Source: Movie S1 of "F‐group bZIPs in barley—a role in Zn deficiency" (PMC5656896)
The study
The authors clone F-group bZIP genes from barley and express some of them in an Arabidopsis bzip19 bzip23 double mutant, which lacks the two related Arabidopsis factors, to test whether they act in the response to zinc deficiency.

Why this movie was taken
It is part of the work on where the barley protein HvbZIP56 sits in the cell. HvbZIP56 with GFP at its C-terminus (green) is expressed stably from the constitutive 35S promoter in the double mutant (bzip19-4 bzip23-2 in the methods). Seedlings were viewed by confocal microscopy; GFP was generally excited at 488 nm and detected at 500-550 nm. Single green panel; the paper says guard cells are in view. The organ and the zinc supply for this movie are not stated. No clock is printed and the frame interval is not given; whether the frames are a time series or a focal series is not stated. Scale bars: 10 µm and 0-25 µm. The last frame is only partly scanned.

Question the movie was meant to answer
Where in the cells is the HvbZIP56-GFP signal found, and does its pattern change through the frames?

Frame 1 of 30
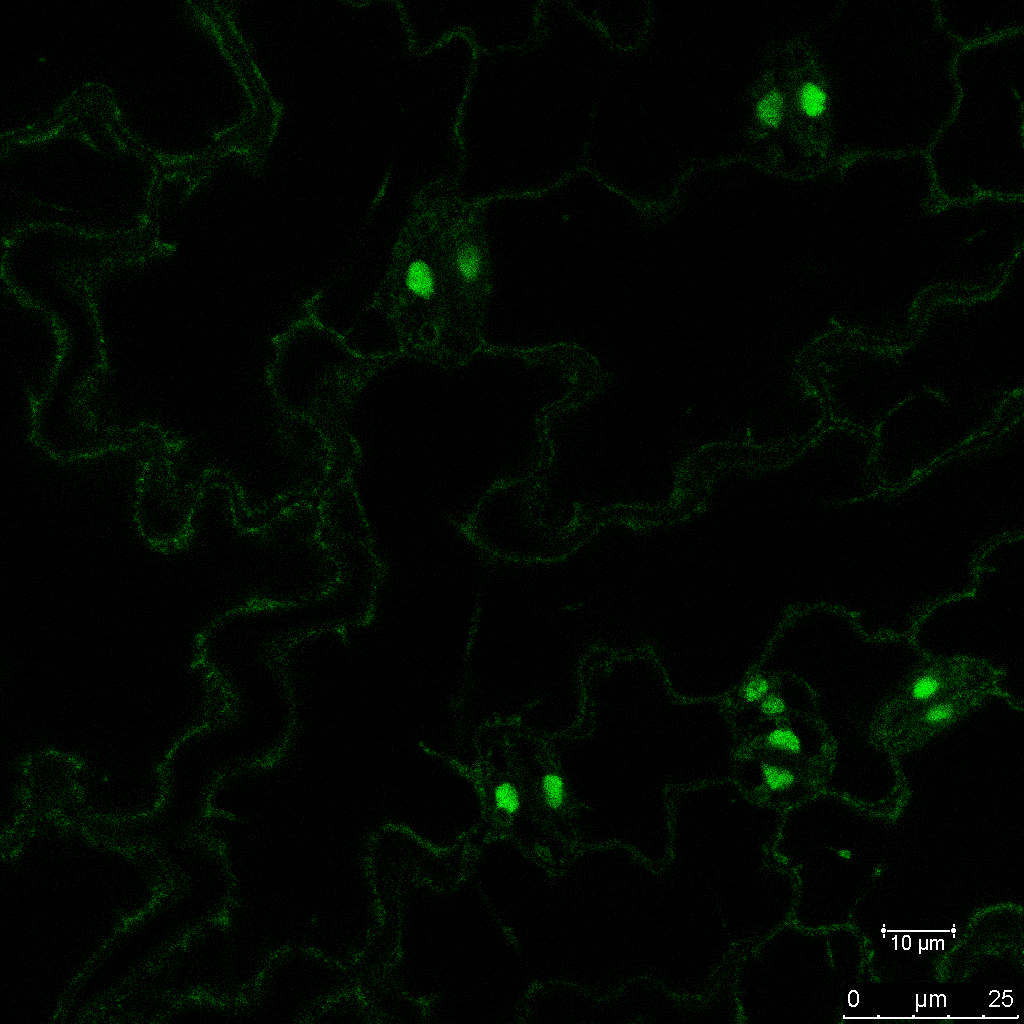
The plant's shoot epidermis, probably leaf or cotyledon, is in view: lobed pavement cells interlock around stomata, each a pair of guard cells that opens and closes a pore. Every cell carries HvbZIP56-GFP driven by 35S, so the signal reports where the protein accumulates, not where barley would normally express it. In Arabidopsis, the related bZIP19 and bZIP23 activate zinc-uptake genes, including ZIP transporters, when zinc is scarce, and other work indicates that zinc binding to their Cys/His-rich motif restrains them. The double mutant lacks both, and the movie asks whether the barley protein reaches the nucleus, where such a factor must act, and whether it stays there.

At the start, HvbZIP56-GFP is concentrated in guard-cell nuclei, seen as one compact, bright body per cell in each pair. A group of four close-set nuclei probably belongs to a stomatal complex with small neighbouring lineage cells. Weaker signal fills guard-cell cytoplasm and lines the pavement cells, where large, dark vacuoles press the cytoplasm against the wall; paired lines fit the cytoplasm of two neighbours. Cleaved GFP or wall autofluorescence could add to this faint signal. Pavement-cell nuclei are not evident, perhaps lying outside this optical section.

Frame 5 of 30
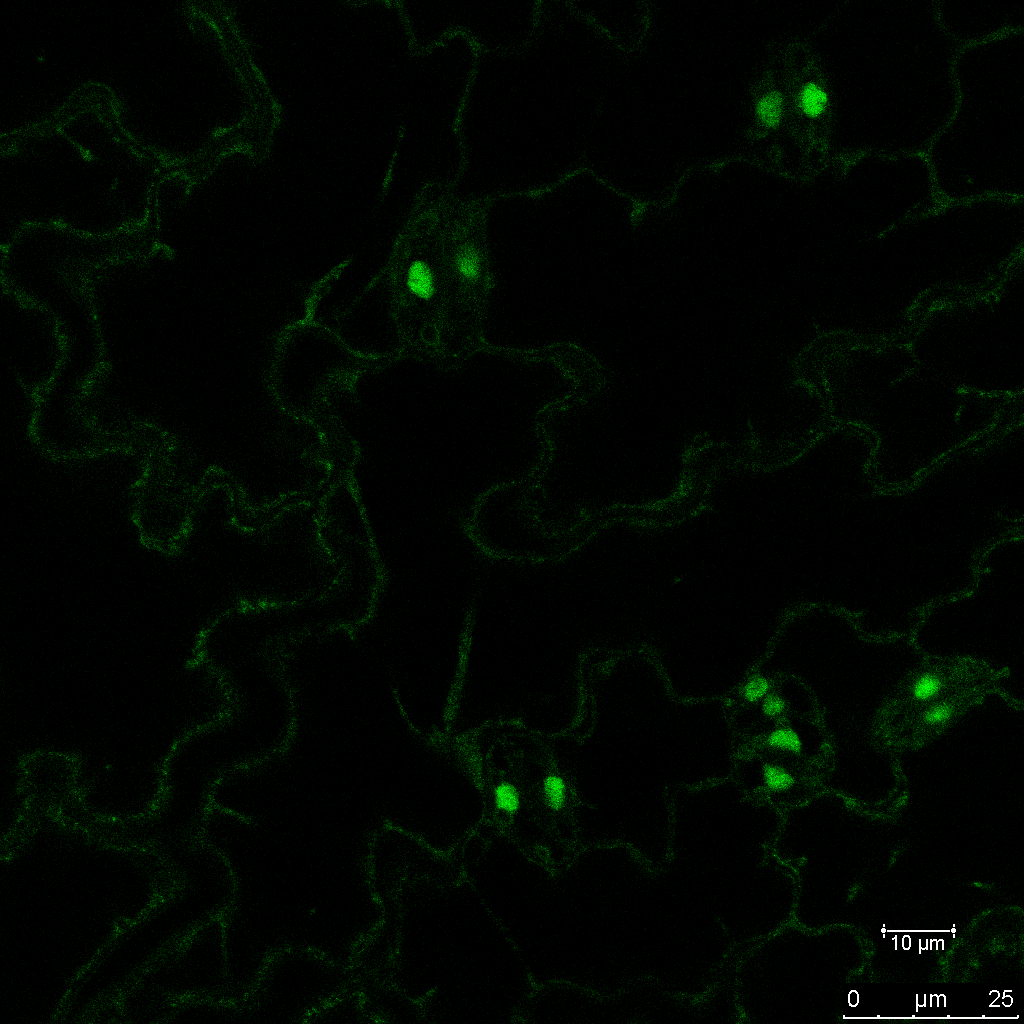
The pavement cells are remodelling their cytoplasm while HvbZIP56-GFP stays concentrated in the guard-cell nuclei. Beside the upper central stomatal complex, a ragged patch of cytoplasm on a pavement-cell lobe spreads and shrinks, then draws out into a tapered strand reaching into the dark vacuole. Above the lower central stoma, another strand gradually thickens, and cytoplasm gathers where it meets the guard-cell margin. These are probably transvacuolar strands, which in other plant cells are reshaped by streaming along actin driven by myosin.

Because cell outlines and nuclei hold their shape and position while the strands change, this looks more like a time series than a focal series, though slight focal drift could add to it. The moving strands make wall autofluorescence a poor explanation for that part of the faint signal; it is cytoplasmic, from fusion protein or cleaved GFP. The nuclei show no clear gain or loss, so there is no sign of net movement between nucleus and cytoplasm.

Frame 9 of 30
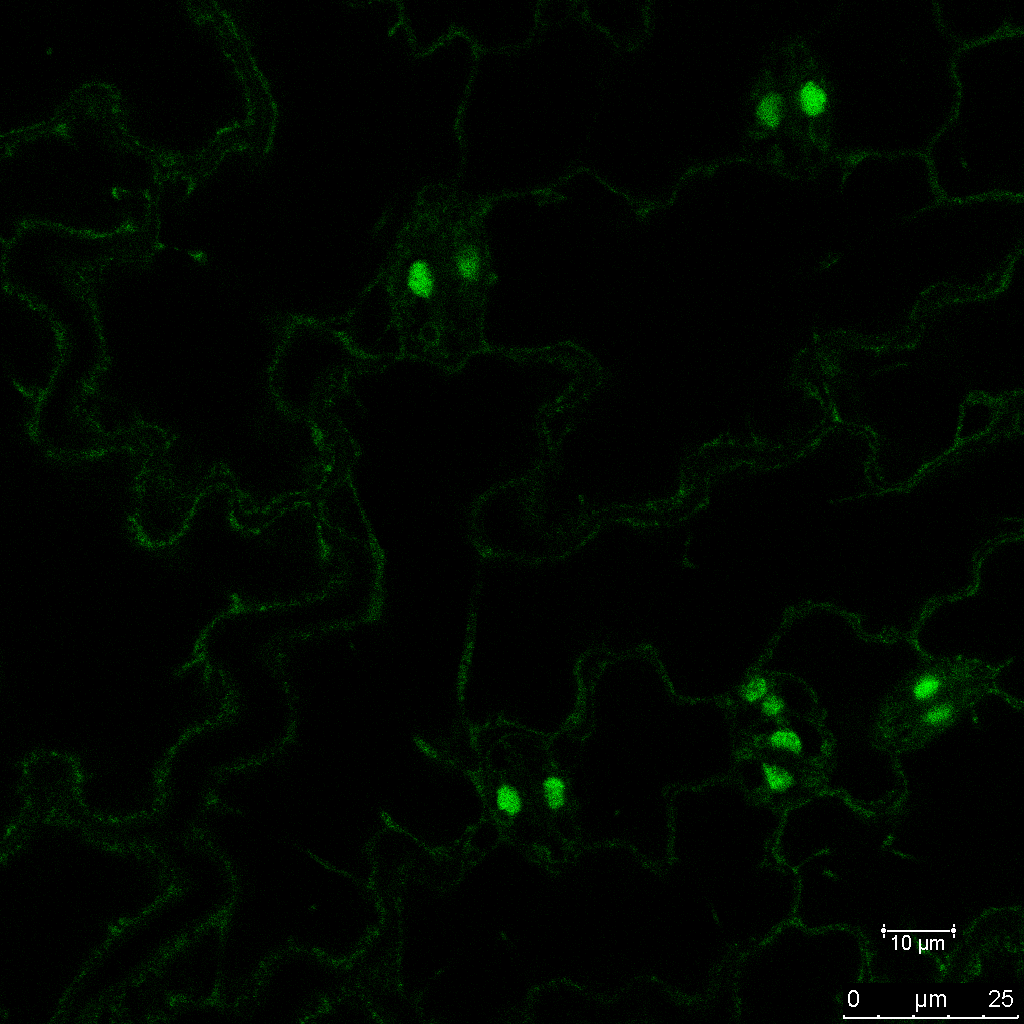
The pavement cells keep redistributing cytoplasm, and the strands prove short-lived. Beside the upper central stoma, the tapered strand forks, collapses into a low patch on its lobe, and is gone by frame 8, leaving a nearly smooth cytoplasmic lining. In the same cell, a stub at the opposite corner grows into a bead on a thin thread, about 5 µm into the vacuole by frame 9. The bead is probably a cytoplasmic swelling, perhaps around an organelle, drawn along a strand by actin and myosin; a strand tilting through the optical section could look similar.

Above the lower central stoma, the long strand persists but its base shifts along the guard-cell margin, as if strands slide rather than only break and re-form. These local, unsynchronised changes with steady cell outlines again favour a time series and living, streaming cells. Through it all, guard-cell nuclei retain strong HvbZIP56-GFP signal with no clear shift to cytoplasm, so nuclear accumulation looks stable over this stretch.

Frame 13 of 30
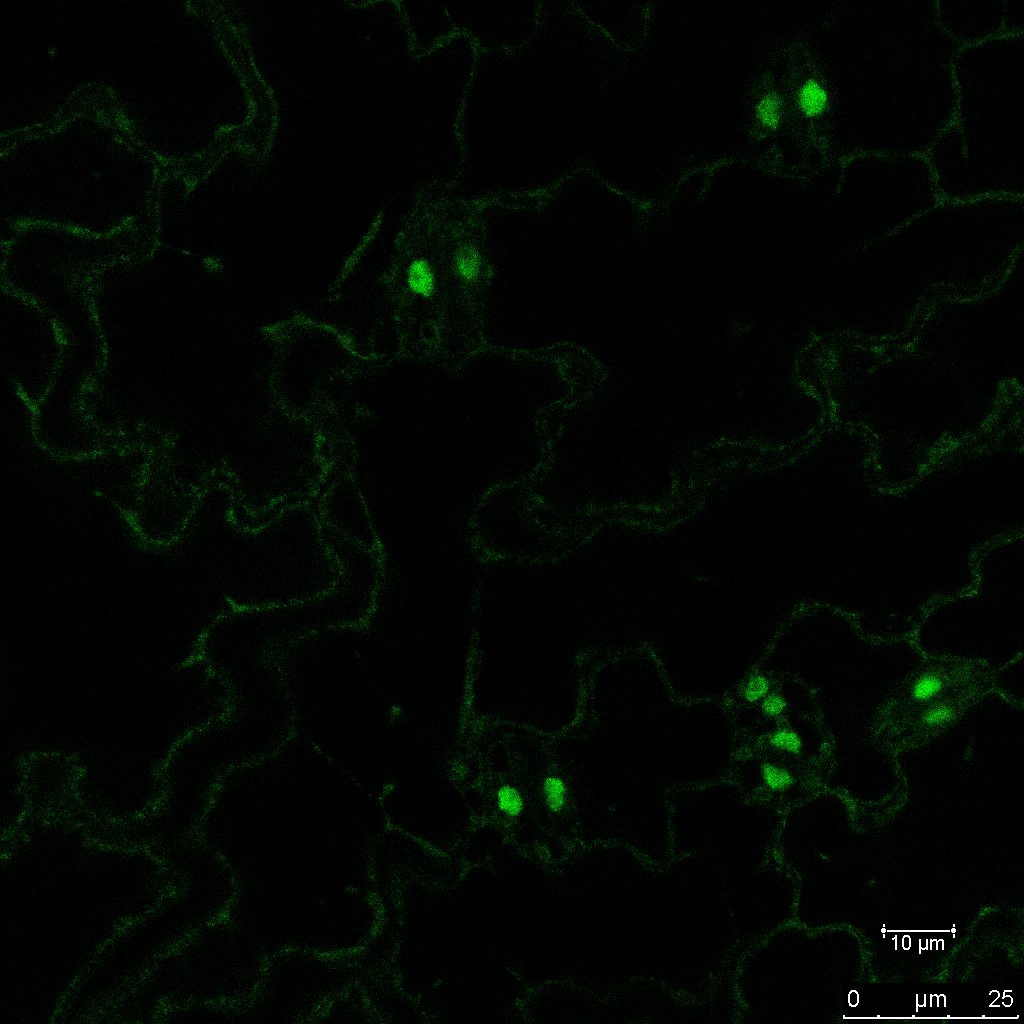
The pavement cells keep moving cytoplasm around the vacuole. In the cell left of the lower central stoma, a short strand swells into a wedge, then disappears as cytoplasm pools along the guard-cell margin; by frame 13 that pool has thinned. A fine thread about 16 µm long meanwhile spans the vacuole from a wall lobe to a stub near the stoma, clear at frames 11 and 12 but fading by 13. Actin-myosin streaming probably drives this. The isolated spot in this vacuole may be a strand cut end-on. The earlier bead drifts only about 2 µm farther out, so strands differ in pace.

Beside the upper central stoma, a new strand about 14 µm long appears at frame 10, joins the neighbouring lobe and branches toward the guard cell at 11, and is a detached rod by 12 and 13. The long strand above the lower central stoma persists, its base broadened by cytoplasm at frames 10 to 12; its single line and uneven, changing thickness fit a transvacuolar strand better than the steady, often paired lining of a cell wall.

Guard-cell nuclei remain far brighter than their cytoplasm, so HvbZIP56-GFP accumulation there looks unaffected by this traffic.

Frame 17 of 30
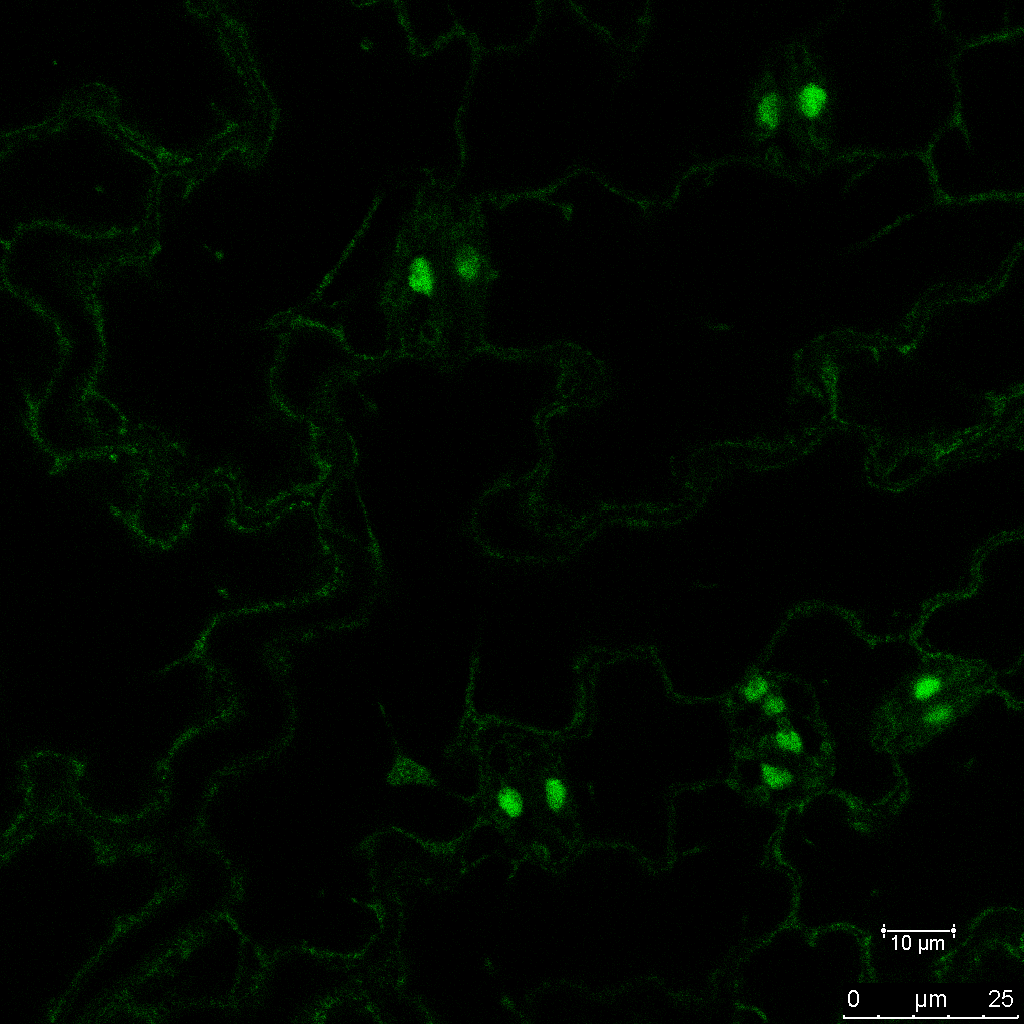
The pavement cell left of the lower central stoma is now moving a larger mass of cytoplasm through its vacuole. Cytoplasm extends from the guard-cell margin over frames 15 and 16, and by frame 17 it forms a triangular body about 6 µm wide, tethered to that margin by one thread and drawn into another on its far side. The far thread lies near the isolated spot seen earlier, which fits that spot being a strand cut end-on. The body is probably a junction where actin-myosin streaming gathers cytoplasm and organelles. It is far dimmer than the guard-cell nuclei, so a pavement-cell nucleus seems less likely, though not excluded.

The long strand above this stoma is withdrawing: its far part fades at frames 16 and 17, cutting it from nearly 20 µm to about 11 µm, as a strand could but a wall lining would not. Beside the upper central stoma, the detached rod connects to the neighbouring lobe, then thins, while the older bead shrinks to faint fragments as its thread disappears. Guard-cell nuclei keep their position and strong HvbZIP56-GFP signal, so vigorous cytoplasmic transport still brings no visible loss from the nucleus.

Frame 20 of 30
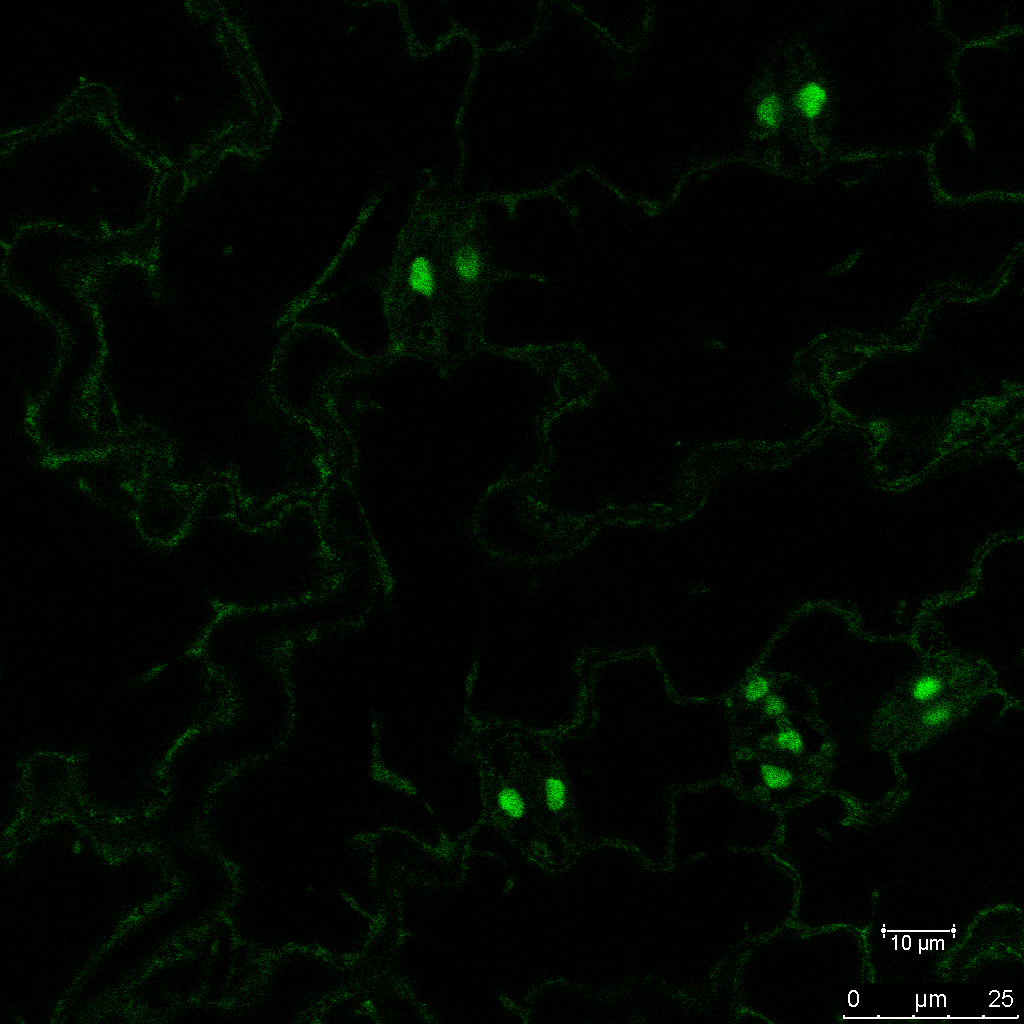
The pavement cell left of the lower central stoma is dispersing the cytoplasm it had gathered in its vacuole. The triangular body narrows in frame 18, and by frames 19 and 20 it is a bent, slender spindle lying a few micrometres farther from the stoma. Its tether also changes anchorage, swinging from the guard-cell margin to thickened cytoplasm along the neighbouring wall, perhaps by sliding. Such rapid thinning and re-anchoring fits a strand junction pulled by actin-myosin traffic and further weakens the idea of a pavement-cell nucleus, though a shift in the plane through the body could contribute.

Other strands grow meanwhile: a stub beside the upper central stoma's right guard cell becomes a thin strand about 8 µm long, and the rod on that stoma's other side thickens again.

Guard-cell nuclei stay in place with HvbZIP56-GFP concentrated in them, so the protein's nuclear distribution remains steady while the surrounding cytoplasm rearranges.

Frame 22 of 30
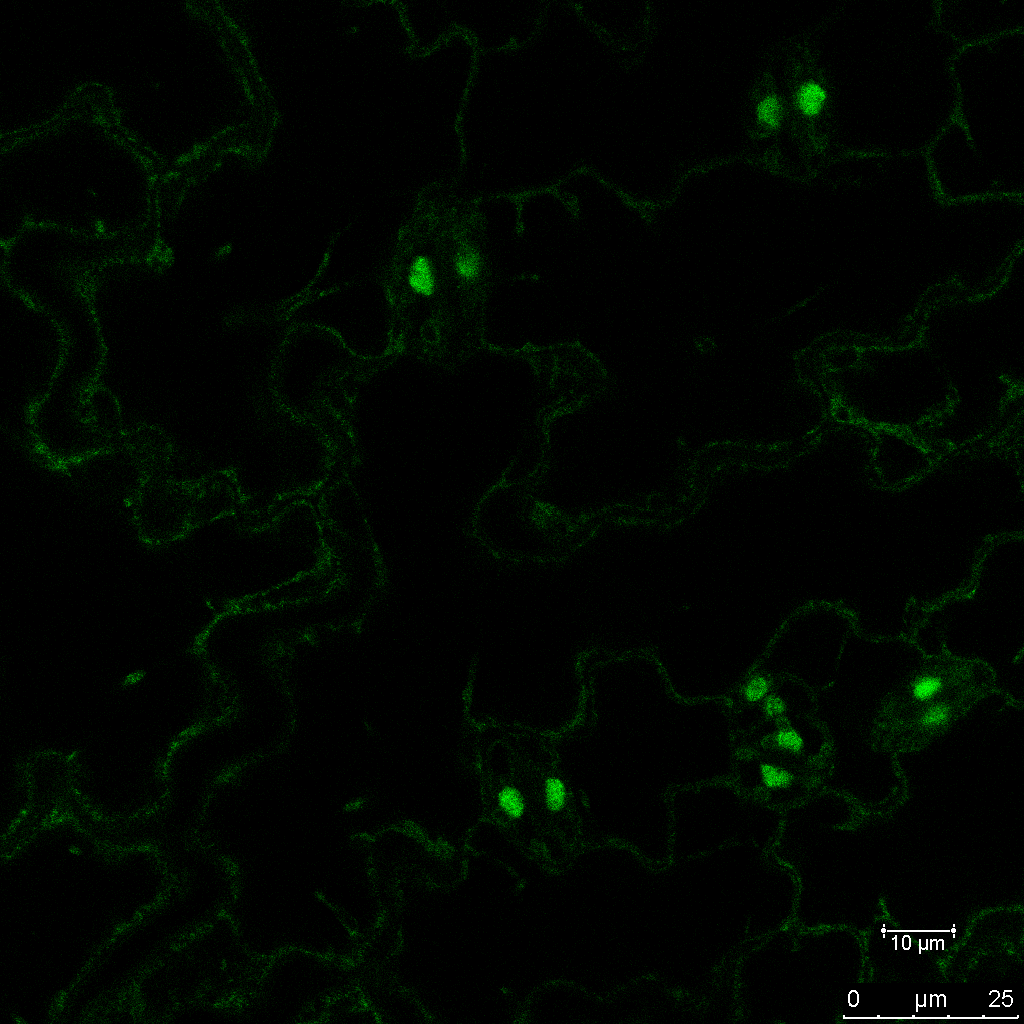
A pavement cell between the two right-hand stomatal areas is building a cytoplasmic bridge across one of its lobes. A small knot near the wall junction and a ragged patch farther out are separate at frame 20. A loose band joins them at frame 21, and by frame 22 it has condensed into a strand about 15 µm long, with a side branch and a dark pocket of vacuole enclosed beneath it. Actin-myosin streaming probably gathers and bundles this cytoplasm, though a fold of cytoplasm entering the focal plane could look similar.

Left of the lower central stoma, the spindle fades abruptly at frame 21, leaving only a small fragment by frame 22. It has dispersed or left the optical section, which again argues against a stationary nucleus. The rod beside the upper central stoma thins and forks at its base, while the opposite strand shrinks.

Guard-cell nuclei retain HvbZIP56-GFP in the same positions, with no matching rise in cytoplasmic signal.

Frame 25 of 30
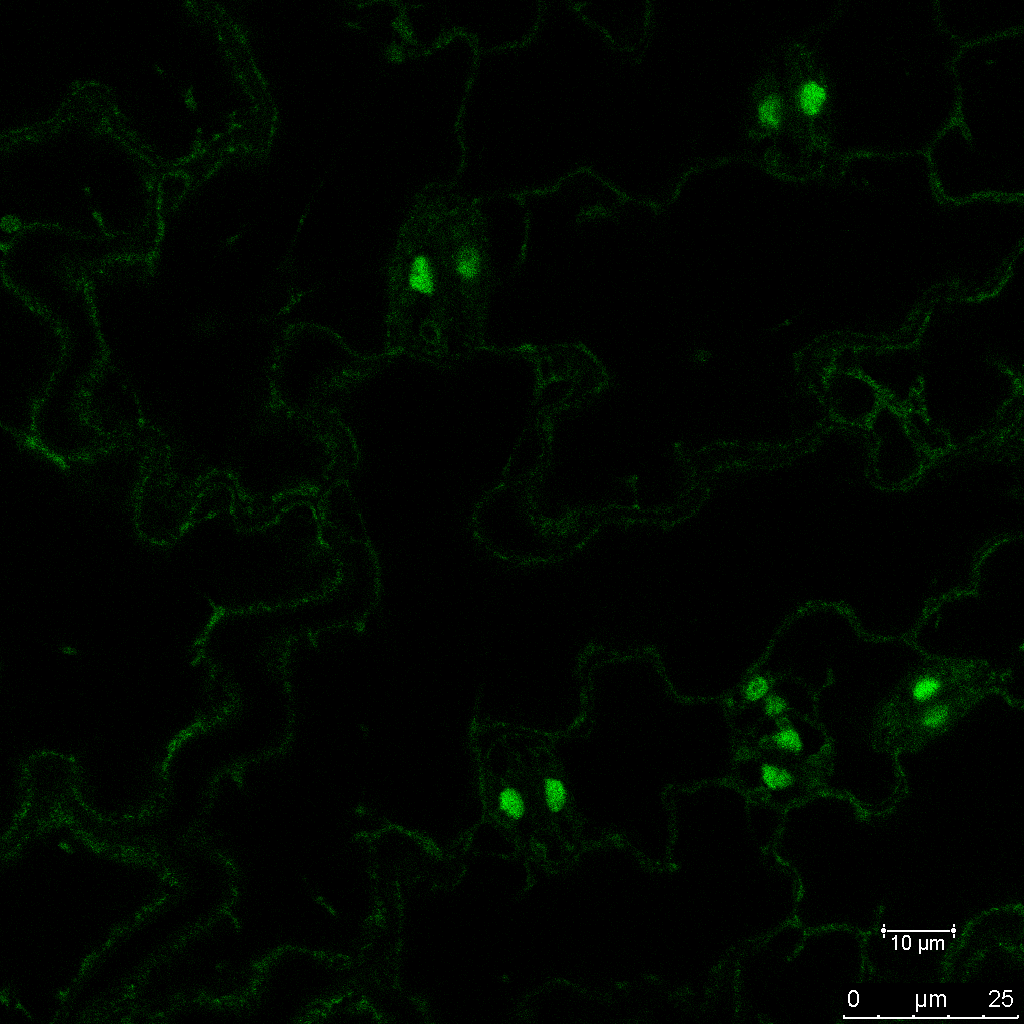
The pavement cell between the two right-hand stomatal areas is now re-plumbing the bridge it had just built. At frame 23 the bridge loosens into a short, broad band near the wall junction. By frame 25 it has become a branched network: one arm of its near end is anchored roughly 6 µm farther along the lobe margin while another keeps to the original side, enclosing a second pocket of vacuole beside the first. Strands that slide, fuse and re-anchor this way probably reflect actin bundles rearranging under myosin-driven streaming, with the vacuole membrane folding around them.

Elsewhere, the forked strand left of the upper central stoma breaks up into faint fragments, and a faint new thread crosses the vacuole there at frame 25. On that stoma's right, a stub lengthens to nearly 10 µm. The long strand above the lower central stoma has withdrawn to a stub of about 4 µm.

HvbZIP56-GFP stays concentrated in the same guard-cell nuclei. The uppermost nucleus of the four-nucleus group has a dimmer centre in several frames, probably the nucleolus, which would place the protein mainly in the nucleoplasm.

